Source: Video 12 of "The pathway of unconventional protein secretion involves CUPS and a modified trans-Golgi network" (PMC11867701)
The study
The authors use live imaging and mutants of budding yeast to ask which Golgi-related membranes and proteins are involved when starved cells secrete proteins that lack a signal sequence. Starvation here means incubation in 2% potassium acetate.

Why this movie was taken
It is part of a set viewing two compartments together by super-resolution confocal live imaging (SCLIM), after 1.5 h of starvation. Magenta is Grh1-2xmCherry, the marker of CUPS (compartments for unconventional protein secretion). Green is, by the caption, Drs2-3xGFP, a lipid flippase of the trans-Golgi network (TGN); the paper's main text instead gives the green marker of this video as GFP-Tlg2, a TGN t-SNARE, so this is uncertain. Overlap looks whitish. It is a single panel, a deconvolved 3D rendering built from optical sections 100 nm apart. The axis icon shows the viewing direction, which differs between the first and last frames. The caption gives 10-s intervals, played at 20× speed; the related figure legend gives 20 s for Drs2. No clock or scale bar is visible.

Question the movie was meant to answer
How are the magenta and green compartments arranged relative to each other in starved cells, and how do their positions and shapes behave over time?

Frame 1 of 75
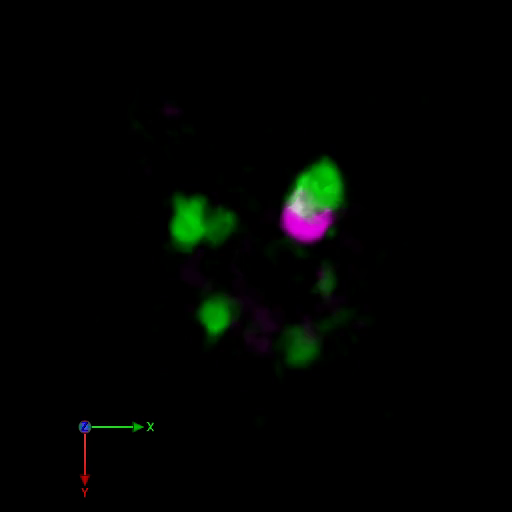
The cell has gathered most of its visible Grh1 into one large CUPS, which sits directly against a TGN element. Grh1 is the yeast GRASP protein. In growing cells it is known to associate with early Golgi membranes and ER exit sites, while the Golgi exists as separate, scattered cisternae that mature from early to late (TGN) identity. From other work, starvation in potassium acetate shifts Grh1 into CUPS, implicated in exporting proteins such as Acb1 and SOD1 that lack a signal sequence. The TGN marker is either the flippase Drs2 or the t-SNARE Tlg2; both report late Golgi membranes, although Tlg2 also marks endosomes.

After 1.5 h of starvation, the two identities are adjoined but mostly distinct: Grh1 fills one end of the joint body, the TGN marker the other, and they overlap only in a patch at their boundary. That could be shared membrane, a tight contact, or overlap in depth along this viewing axis. Several other TGN elements, one of them a bilobed pair, carry little or no Grh1, so association with CUPS is not general. Fainter Grh1 elsewhere may be small membranes or background. The coming frames test whether this pairing lasts, and whether either partner moves or remodels.

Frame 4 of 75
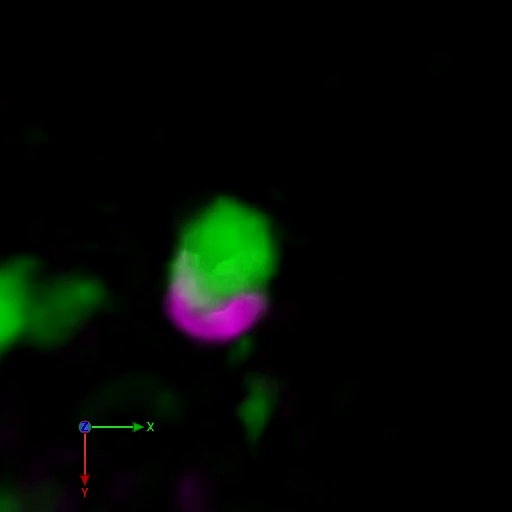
The CUPS and its TGN partner have kept the same arrangement. The rendering is zooming in, so their apparent enlargement, along with that of the neighbouring TGN elements, is not membrane growth or movement.

The closer view refines the geometry: the visible Grh1 forms a crescent whose concave edge follows the rounded end of the TGN element. It could be a true shallow cup, or a rounder CUPS that is partly covered by TGN membrane lying nearer the viewer. The markers mix mainly along one flank, while elsewhere the boundary is fairly sharp. Such lopsided overlap would fit a local zone of shared or closely apposed membrane, but one compartment lying over the other in depth could look the same, so only another viewing angle can separate these.

A small TGN-marked fragment lies just beyond the CUPS's outer face. It may be a separate carrier or part of a thin extension, but nothing here shows it budding or fusing. Whether the pairing is stable over time remains untested.

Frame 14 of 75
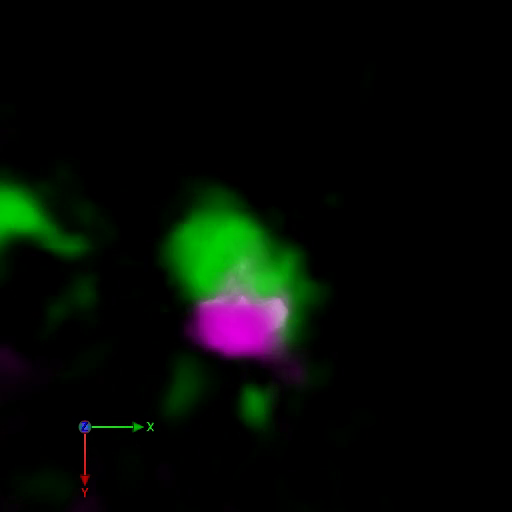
The CUPS and its TGN partner stay joined while their outlines change, so the contact outlasts any one geometry. After a short hold on the starting moment, time runs on with the viewing axis unchanged, so these are not changes of camera angle. The TGN element goes from a rounded body, through a slanted form with a drawn-out end, to a lobed mass whose side lobe now runs down the flank of the CUPS. Visible Grh1 alternates between a block and a crescent, and is briefly reduced to a thin rim when the TGN is broadest over it. Such quick reversals look more like the TGN covering and uncovering the CUPS than like Grh1 being lost and regained, so the crescent need not be a real cup.

Marker overlap moves from one flank to the boundary and the opposite flank. That argues against a fixed shared domain, favouring a contact that is continually readjusted, although the pair turning as a unit could look similar.

The neighbouring TGN element also reshapes, ending with a thin arm, so this mobility does not depend on CUPS contact. A second Grh1 body appears near that neighbour for three successive views and is then gone; I cannot tell whether it formed there or drifted into and out of view.

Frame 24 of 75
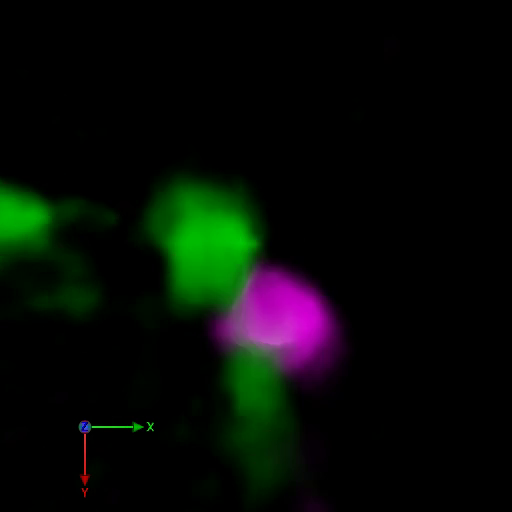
The CUPS keeps its contact with the main TGN body while swinging around it, ending at its lower flank, and it now also touches a second, elongated TGN element on its far side. The TGN lobe running down the CUPS flank extended past it early in the interval. TGN-marked membrane then persisted beyond the CUPS, varying in length. It could be part of the same TGN, wrapping behind or across the CUPS, or a separate element docking there.

Marker overlap rises and falls. Grh1 first shrinks to a small spot beside a mixed zone, then is large again almost at once, so TGN membrane passing over it is likelier than disassembly and rebuilding. Overlap later forms bands across the CUPS, then nearly vanishes, leaving a sharp boundary. This reversibility argues against Grh1 membrane steadily maturing into TGN, and favours two compartments that touch and slide past each other, though brief local membrane continuity remains possible.

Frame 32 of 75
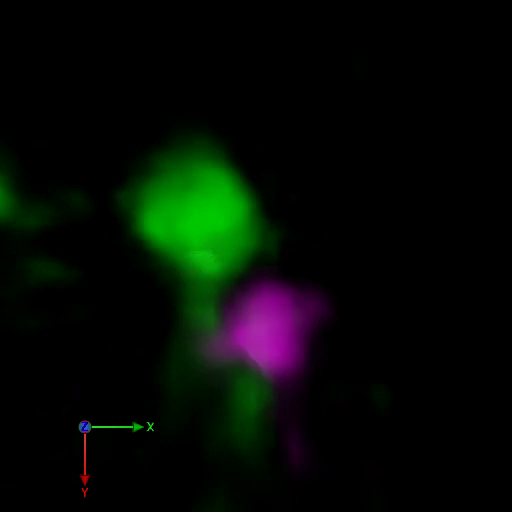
The CUPS makes and breaks contact with the large TGN body repeatedly. A narrow gap opens early on, the two press together again, a second gap appears midway and closes at the next view, and a third is open in the current frame. Each return is quick, within one or two time points, so the association looks recurrent rather than fixed.

Between gaps, Grh1 flattens against the TGN flank, curves under its end, and later presses a broad face against it with a bright mixed strip. The curved form could be a soft compartment moulding to its neighbour, or a rounder one partly covered by TGN. Overlap stays mostly at the seams, and both markers keep separate cores.

In the current frame a thin TGN process runs down alongside the CUPS across the gap. It may be a tether or tubule, or unrelated membrane at another depth. The far TGN element rounds up midway, then becomes narrow again, so by now it behaves more like a separate body than a wrapped-around lobe. Grh1 also shows short projections and a faint tail; nothing visibly detaches, and its dimming could reflect bleaching or depth rather than lost membrane.

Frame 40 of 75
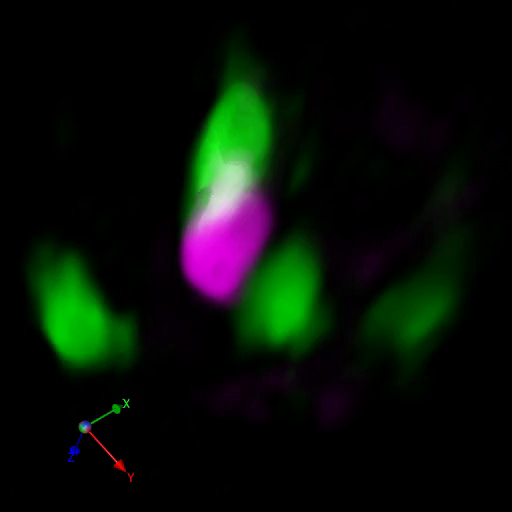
The CUPS is at its furthest from the large TGN body at the start of this interval, then re-presses against it. The gap closes into a broad, flat seam, and the CUPS shifts along the TGN flank and back beneath its end. The thin TGN process beside it is lost from view during this reattachment, so a persistent tether of that kind seems unnecessary. The far TGN-marked material spreads, narrows and rounds up, leaving little clear contact with the CUPS, which supports calling it separate.

The movie then jumps back to its starting moment and the rendering begins to turn. The sudden return of strong signal, the broad mixed zone and the old neighbours is therefore not a biological recovery. The turn tests the overlap as it was at the start: Grh1 and the TGN marker still form distinct cores with a strong mixed zone between them, so simple superposition along the original axis is less likely, although axial blur could enlarge it. Grh1 now looks like a rounded, solid body, so the crescent first seen was largely a CUPS partly covered by the TGN. A TGN neighbour's apparent approach comes from viewpoint, not docking.

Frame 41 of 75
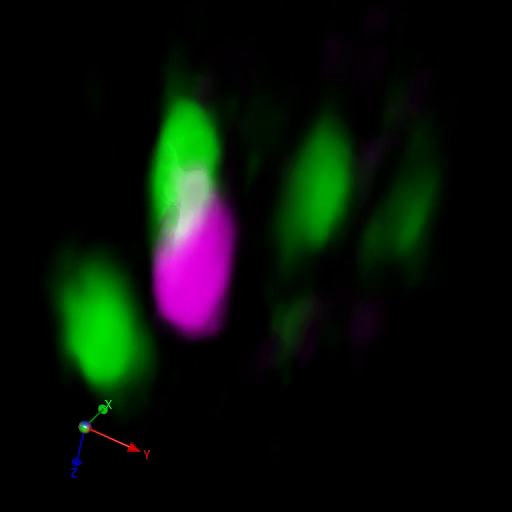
The CUPS and its main TGN partner show no biological change, because this is still the movie's starting moment while the rendering keeps turning. The same two cores meet at the same oblique seam with the same mixed zone.

The new angle clarifies the arrangement. The TGN element that seemed to close in on the CUPS now appears across a clear gap, so its approach was projection rather than docking. The bilobed neighbour on the other side is also clear of Grh1. Only the main partner is visibly joined to the CUPS, which makes contact selective among TGN elements at this moment. Grh1 keeps a full, rounded outline, again unlike a shallow cup.

The mixed zone persists as the view turns, supporting real close apposition or a small shared domain. However, the partners are now stacked largely along Z, where all bodies look stretched by poorer axial resolution. That blur could widen the overlap, so the case against superposition is only modestly strengthened, and membrane continuity remains unproven.

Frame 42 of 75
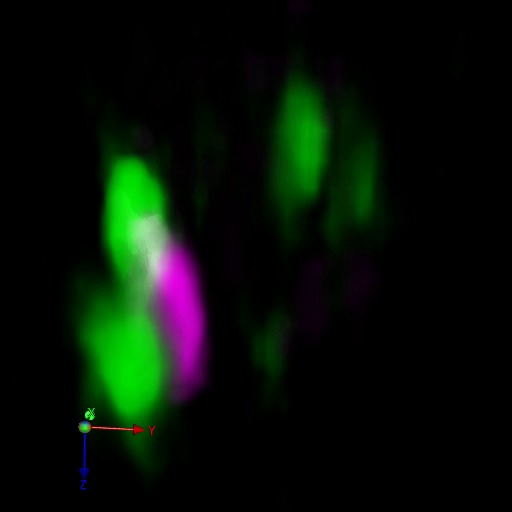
The CUPS and its main TGN partner again show no biological change. The rendering has turned to look almost straight along X at the same starting moment, and the same cores and mixed zone are recognisable.

From here the bilobed TGN neighbour, a different body from the one that seemed to approach earlier, appears to lie against the CUPS and reach the main TGN body. The previous angle showed a clear gap between them, so it is lying in front rather than docking or fusing. The paler, greyish band between them probably reflects that superposition too.

The strong mixed zone at the original seam behaves differently: it stays between the same two partners through a substantial turn. That supports close apposition or a small shared domain, within the limits of axial blur. Grh1 looks like a slim, curved slab here, but it was a full, rounded body at the previous angle of the same moment. The neighbour is therefore probably hiding part of it, and the slab is not evidence of a flattened CUPS.

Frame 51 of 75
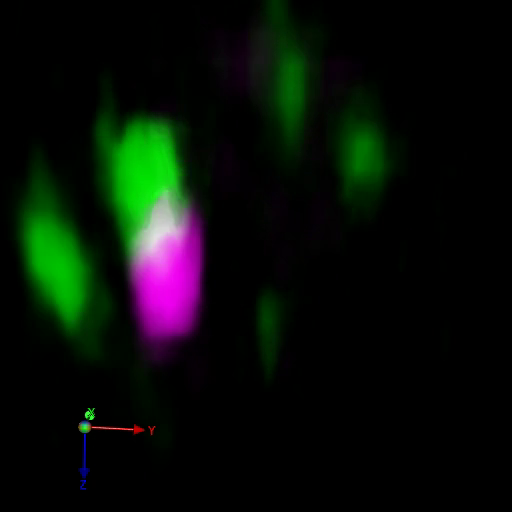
The CUPS holds onto its main TGN partner while the bilobed TGN neighbour moves clear of both. The movie has restarted from its first moment and now shows the same early sequence from the side: the CUPS makes the same back-and-forth movements along Y as in the first run. These are not new events, but a second angle on the early contact.

In the first resumed view a dark line separates the neighbour from the CUPS, and it widens by the end, which supports reading its earlier contact as overlap in projection.

The lasting seam is readjusted: Grh1 first meets the TGN end obliquely, then slides up so that the two lie side by side along a narrow mixed strip, and finally drops back beneath it with a broader mixed cap. This reversal fits sliding or rocking of two apposed compartments better than progressive conversion of one into the other, though brief membrane continuity is still possible. Grh1 is a stout, solid body throughout, including at moments when the first view showed only a crescent or thin rim. The TGN, lying nearer the first viewpoint, had been covering it.

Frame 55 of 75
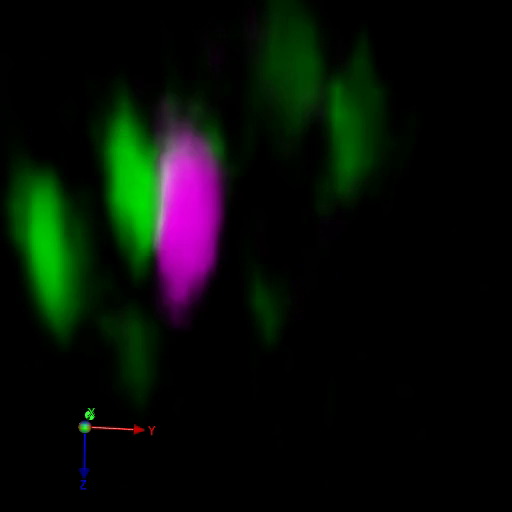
The CUPS swings from beneath its main TGN partner to lie alongside it. Most of the shift is complete by the first new view, and the flank-to-flank contact then holds, so it can change geometry quickly without coming apart. The broad mixed cap becomes a narrow strip along the seam. The partners now lie side by side mainly along Y, where resolution is better than along Z, so axial blur probably inflated the earlier cap. The thin strip favours two distinct compartments pressed together, although it could still hide small points of membrane continuity.

A dimmer TGN lobe arches over the CUPS top, then leaves only faint signal on its far upper flank, while the main TGN body looks slimmer. This is probably the lobe that ran down and past the CUPS in the first run, now seen to lie above it in depth. Grh1 keeps a full core at the moment when it seemed to shrink to a spot in that run, so TGN membrane was covering it and the compartment did not disassemble. Nor is there any sign of conversion to TGN identity. The neighbouring TGN element stays clearly apart, so the lasting contact remains selective.

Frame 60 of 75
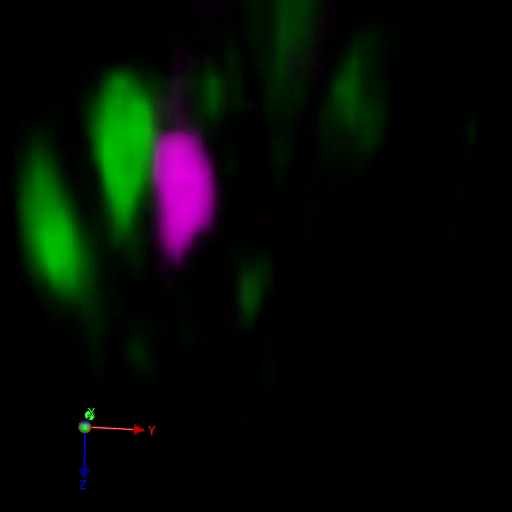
The CUPS stays beside its main TGN partner but loosens its hold, until only the CUPS's upper shoulder meets the TGN flank and their lower ends diverge across a dark wedge. Marker overlap almost vanishes, returns as a mixed zone over the CUPS's upper corner, thins to a strip and is nearly gone again. Grh1 keeps its strong core throughout, so the mixed zone behaves more like a changing contact than a stage in conversion of CUPS into TGN. Brief membrane exchange at the contact cannot be excluded.

The dim TGN material over the CUPS top reappears, then breaks into fainter pieces, leaving a small separate spot. At these same moments the first run showed mixed bands crossing the CUPS. Those bands were therefore largely TGN membrane lying above it in depth, rather than TGN marker inside the CUPS. Whether this material is a lobe of the main TGN body or a fragment of its own is still unclear.

Grh1 ends as a shorter, notched body; tilting, reshaping or membrane loss could explain this, and no carrier is seen leaving. The neighbouring TGN element also shortens and re-elongates without touching the CUPS, so TGN membranes remodel whether or not they are paired.

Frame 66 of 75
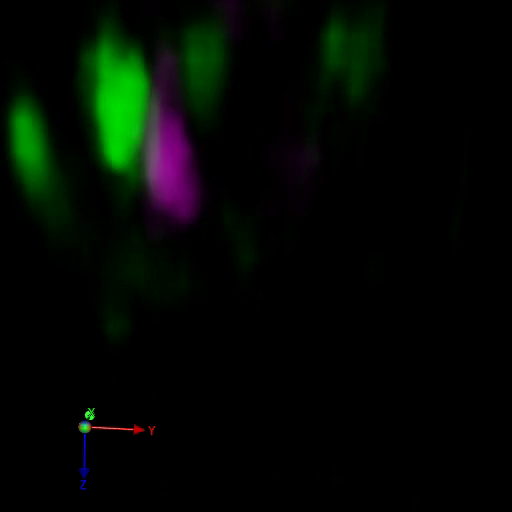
The CUPS lets go of its main TGN partner and quickly takes hold again, so their association is reversible rather than a permanent join. Grh1 first runs close along the TGN flank, with little overlap. A clear dark gap then opens along the whole seam, but by the next view the CUPS is pressed against the lower TGN flank, and it ends with a pale mixed strip along that side. This is the first of the gaps in the earlier run seen from a second direction. Because it is open from both angles, the two bodies really separated in space, though a thin or dim tether could be missed. Recapture probably reflects weak tethering or crowding.

A dim TGN element overlaps the CUPS top, shifts to its far side and ends larger there. It matches the far TGN body that rounded up beyond the CUPS in the first run, which supports a separate body over a lobe of the main TGN.

Grh1 finishes slimmer and dimmer, with a faint extension between the two TGN bodies. The first run also showed a dip at this moment, so flattening or turning may be real, but bleaching and depth could contribute and nothing shows conversion to TGN.

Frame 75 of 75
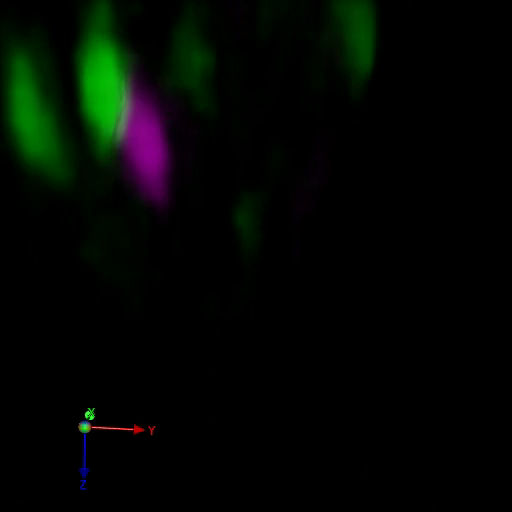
The CUPS parts from its main TGN partner twice more and returns each time, so the single release seen earlier was part of a repeated touch-and-go. A dark gap opens almost at once and closes at the next view into a mixed edge, then reopens at its widest and stays open for two time points. Grh1 then approaches again and ends against the lower TGN flank, with only a thin mixed strip at the seam. Both gaps also appeared at the same moments from the first angle, so they are real separations, three in all and not six. A dim tether could persist through them, but a stable shared membrane domain now seems unlikely. Tethering factors or confinement in crowded cytoplasm probably bring the pair back together.

Grh1 passes from wedge to small spindle to a broad, dim body, then becomes compact again, but it does not regain its early strength. It is dimmer at the end than at the start from both angles, while the main TGN core loses less brightness. Bleaching of mCherry could explain this, and loss of Grh1 from the CUPS cannot be excluded. Both markers keep distinct cores to the end, giving no sign of CUPS converting into TGN. The dim far-side TGN element fades and shifts separately, and the neighbouring TGN element reshapes without touching Grh1. Whether cargo or membrane passes between the compartments remains unseen.

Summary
In yeast starved for 1.5 h, Grh1, the GRASP protein associated with early Golgi membranes in growing cells, sits mainly in one large CUPS. TGN-marked membrane (Drs2 or Tlg2) is spread over several bodies, and the CUPS keeps company mainly with one.

The movie shows one short sequence twice. Frames 8–37 run from the first angle; the movie then returns to its starting moment (38), turns (39–42), and frames 46–75 replay the same 30 steps from the side, each frame matching the one 38 earlier. If each step is one interval, the sequence lasts about 5 min at 10 s or 10 min at 20 s.

The CUPS first lies partly beneath its TGN partner, with broad overlap (1–13, 46–51). It swings to the partner's flank while a TGN lobe passes over it (14–21, 52–59), and then the contact thins (22–25, 60–63). It separates and returns three times (26, 29 and 32–33; from the side 64, 67 and 70–71), ending in contact (37, 75).

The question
The movie answers much of it for this one pair. The CUPS and TGN are mostly distinct compartments lying side by side, with separate cores from both angles. Much of the strong overlap and the apparent cup shape in the first view come from TGN membrane lying over the CUPS: from the side, Grh1 is a solid body at the same moments. Both partners move and reshape, and contact is selective and recurrent. The three gaps are open from both angles, so they are real separations at this resolution. Neither marker's core converts to the other.

Axial blur leaves open whether membranes are continuous at the seam during contact. One pair cannot show how common this is, although in another of the paper's movies, of Grh1 and Drs2 at 1 h, a CUPS touching a TGN body also parts from it. No cargo was imaged. The marker's uncertain identity matters, since Tlg2 marks a TGN sub-compartment that receives endocytic cargo (PMC10361720).

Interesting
1. The CUPS parts from and regains the same TGN body three times within 12 steps (26–37, seen again at 64–75), each gap lasting one or two time points. This could be kiss-and-run-like exchange, weak tethering or confinement. I am confident of the gaps, but not of the mechanism. Contact durations across many cells, compared with randomised positions and tether mutants, would test this; a photoconvertible membrane protein would test exchange.

2. The overlap shrinks from a broad mixed zone to a thin strip in both views (from about 22 and 60), while Grh1 dims more than the main TGN core. The CUPS could be losing shared TGN membrane or Grh1, but the pair also turns from stacked in depth to side by side, and mCherry may bleach. Confidence is low. Correlative electron tomography at different starvation times, with a bleaching control, would separate these.

3. A TGN lobe extends over the CUPS (14–21, 52–59) and a TGN body later sits separately on its far side (28, 66). The two views probably show the same membrane, which may have detached from the main TGN body or been a visitor throughout. I am moderately confident that it is separate at the end, but not of its origin. Faster imaging with TGN, endosome and carrier markers, plus a CUPS cargo such as Acb1, would test this.

